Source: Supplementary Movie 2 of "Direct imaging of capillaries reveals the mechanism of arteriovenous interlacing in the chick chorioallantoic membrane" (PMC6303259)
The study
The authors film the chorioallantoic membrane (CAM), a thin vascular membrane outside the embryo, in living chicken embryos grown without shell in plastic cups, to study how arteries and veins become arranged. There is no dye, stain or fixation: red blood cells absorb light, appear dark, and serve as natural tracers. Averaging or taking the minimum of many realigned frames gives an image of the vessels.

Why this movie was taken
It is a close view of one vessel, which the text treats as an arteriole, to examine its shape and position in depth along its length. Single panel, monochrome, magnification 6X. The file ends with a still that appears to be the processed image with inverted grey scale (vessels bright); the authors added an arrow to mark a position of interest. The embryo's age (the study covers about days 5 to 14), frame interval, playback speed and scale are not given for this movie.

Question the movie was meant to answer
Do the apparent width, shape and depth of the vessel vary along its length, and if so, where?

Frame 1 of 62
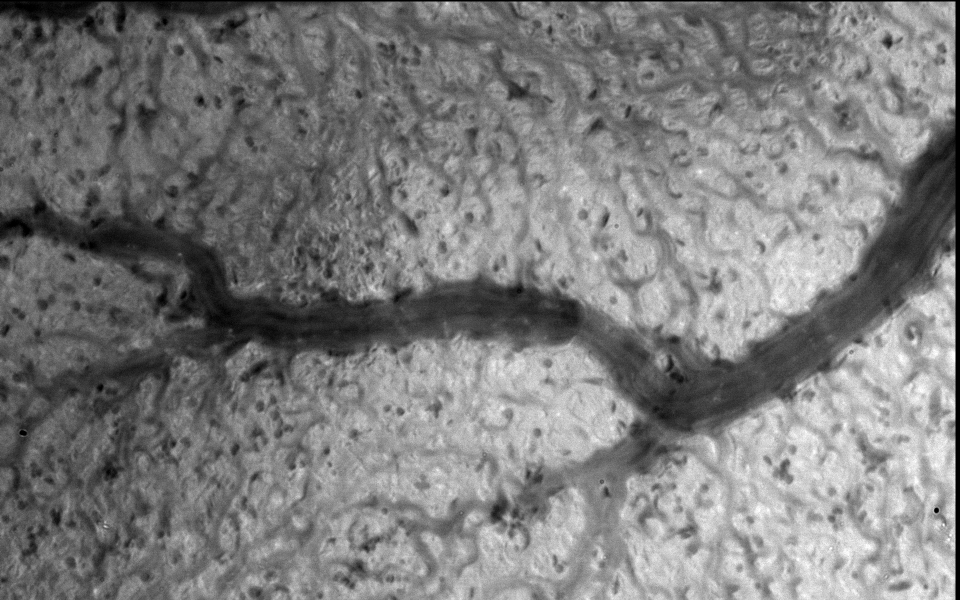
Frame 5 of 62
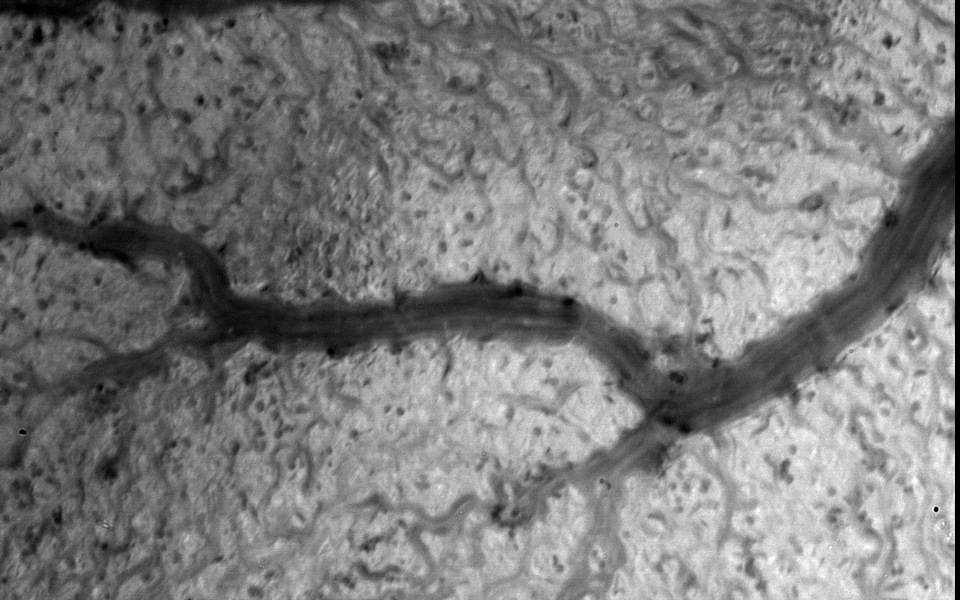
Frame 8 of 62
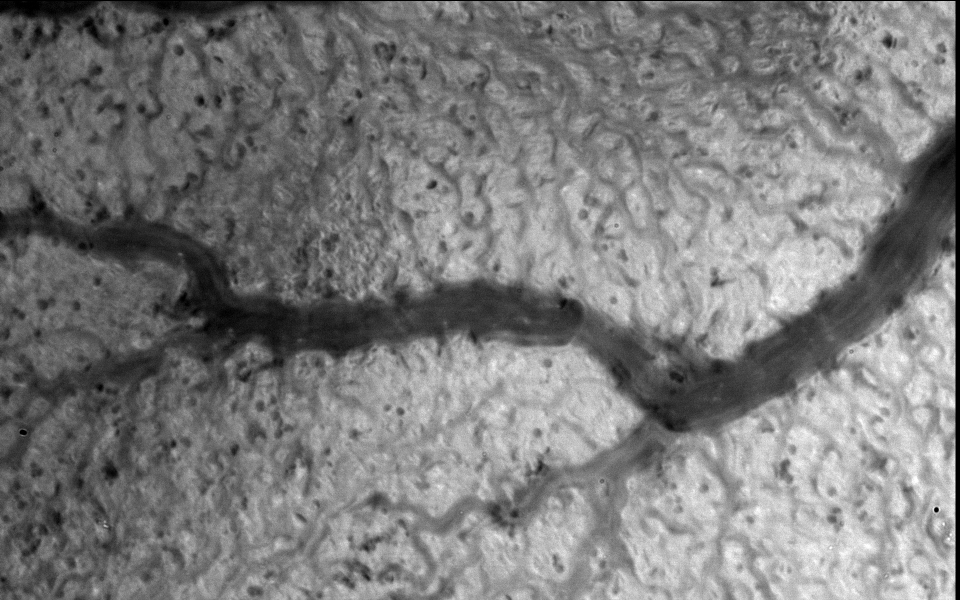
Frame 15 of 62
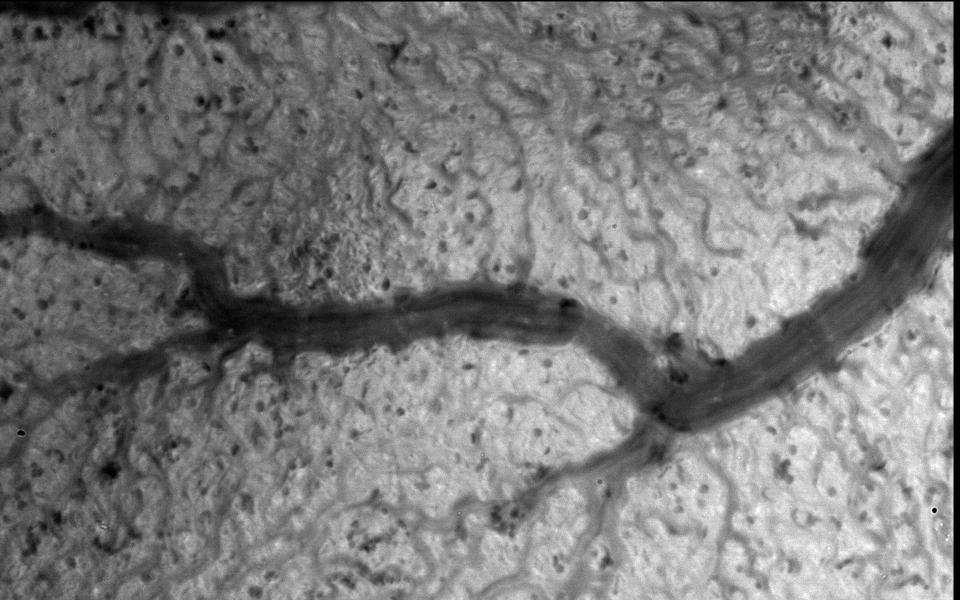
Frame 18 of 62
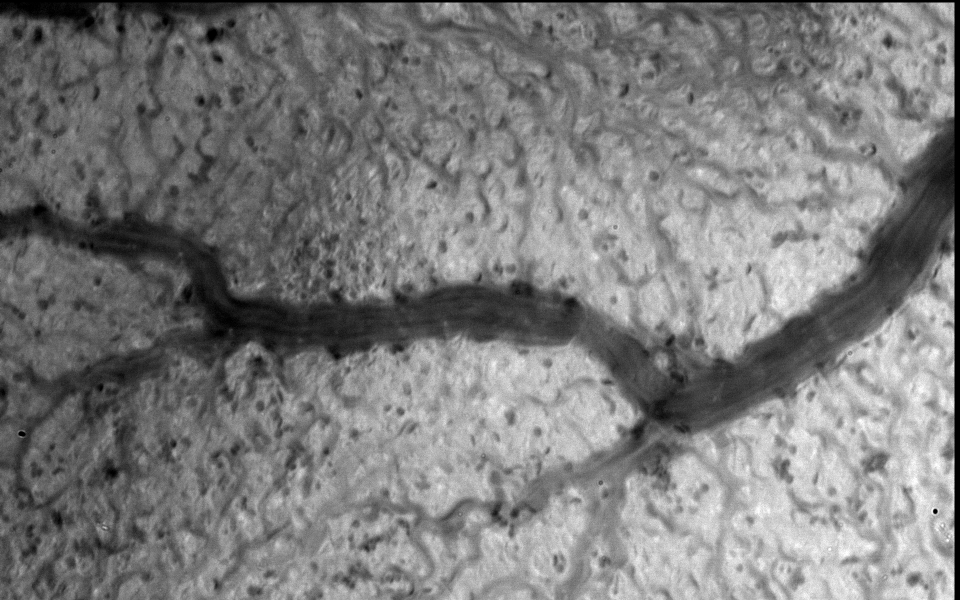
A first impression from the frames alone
The vessel is wide, then narrow, then wide again, so the delaminated part may be a short sunken bridge with two ends. Seen: the mid-portion ends in a rounded contour, the next stretch is narrower and paler, and the trunk becomes broad and dark again past an oblique edge at the bend. Both edges stay put while the blood is replaced, and both remain in the still. Only the first is marked by the arrow. No sizeable branch is visible at the first edge, so loss of flow to a branch does not readily explain the narrowing there. Inference: the vessel may leave the capillary plane at the marked step and rejoin it at the branch mouth, so separation could start as an isolated segment rather than advance as one front.

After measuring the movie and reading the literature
Artery looks wide, narrow, then wide again
In one artery of one living chick embryo, a short stretch looks narrower and paler than the broad stretches on either side; it may be a short sunken bridge, but its depth was not measured and its upstream end is mixed up with a branch point.

The tests that would decide this, depth and lumen thickness at both edges, cannot be run on a single-focus clip of 50 frames, and the one proxy for thickness came out against the simplest form of the idea. Everything below concerns one vessel in one embryo.

The source authors hold that chick CAM arteries begin flat against the ectoderm, then peel off and round up upstream. Movie 2 is their example, with one arrow at one step. The first reader saw a second step.

The outline is real. The artery is about 54 px wide, drops to 40 px, and is 55-61 px in the far trunk. Both edges hold within half a pixel in 10 of 10 time blocks while blood is replaced, without drift or splicing. Red cells leave the trunk on both sides, so it is an artery and the far trunk is upstream. That upstream stretch has in-plane side branches (9 roots along 214 px) and a flat-topped profile, where the paper's scheme expects a round vessel. A ring of moving cells seems to lie over the vessel near the bend. Those signs favour a short detached stretch held at both ends.

The signs against are substantial. The narrow stretch is the palest, with integrated absorption 44% of the mid-portion, whereas a flat tube rounding at constant perimeter should gain area; by the authors' own absorption rule it is the thinnest part. Its edges are not clearly blurred, and the supposedly flat mid-portion has the roundest profile. Darkness largely returns before the oblique edge, and that edge coincides with a branch mouth, so edge 2 is much less secure than edge 1. Chimney-like spots occur on both broad parts. The lack of side branches on 56 px of narrow vessel is weak evidence.

The form did not repeat in full in any of five other movies opened, of which one was measured, three only viewed, and one not viewed. In Movie 8 one arteriole has a broad base and a waist in 8 of 8 frames from 58 to 92, but re-widens downstream by only 0-4 px outside the fork, and its pallor runs the other way.

Fig. 2b shows this field and marks the first step, D1/D2 about 1.3. No passage I read describes the second, and five searches found no equivalent. A two-ended bridge and an ordinary parent-daughter branch point are about equally likely. That separation begins as an isolated segment is untested.

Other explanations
1. Parent and daughter, about 40%, level with the best reading: a broad parent artery divides at the bend; the narrow daughter lies deeper, then flattens at the single arrowed step, as the paper says. For: branches leave at the bend; edge 2 coincides with the branch mouth; OD recovers before it. Against: far trunk is hardly broader than the mid-portion (55-61 v 54.5 px) and is flat-topped with in-plane side branches.
2. True local constriction without change of depth, about 15%. For: integrated OD 44%, fairly sharp edges. Against: rounded, abrupt end with a variable spot at the arrow and an apparent overlying ring. Trunk speed, which would test it, was not measurable.
3. Flow lost to branches as the whole cause, below 5%: width returns downstream with no inflow seen.
4. Reader's refuting case. Equal cross-section is refuted for the pale part (40 v 55-61 px; OD 0.81 v 1.06-1.14), less so for the part nearest the bend (46.5 px; 1.01). Equal depth is not excluded.
5. Drift or splice: rejected.

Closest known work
PMC6303259 (source, opened): nearest. Same vessel, same first edge, same idea of delamination with narrowing. Left as new: the measured re-widening upstream of the narrow stretch, and the mismatch between absorption and the round-tube reading in this vessel.
PMC8669669 (coalescent angiogenesis in chick CAM; opened for matching passages only): cites the source; those passages do not treat flattening or vessel depth.
Five searches found no paper on a short submerged arteriole bridge in the CAM; closed-access histology and cast studies were not reachable, so absence in print is not shown.

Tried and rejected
PIV inside the trunk: unreliable, so no speed test of lumen area. Edge blur as a depth gauge: inconclusive. Width fits from about s=420 px to the bend and the branch width (33-53 px) run into neighbours and were not used. Side-branch gap: 56 px is too short to be significant.
Movie 8: hand-set anchors, no blinding. Base-to-waist contrast persists through frame 112 (31.5 v 22 px) and is weaker at 118 (29 v 23.5); my earlier statement that it faded sooner is withdrawn. The wide last bin lies beside the fork and is confounded. The base there is often paler than the part beyond it, the opposite of Movie 2, so pallor does not repeat.

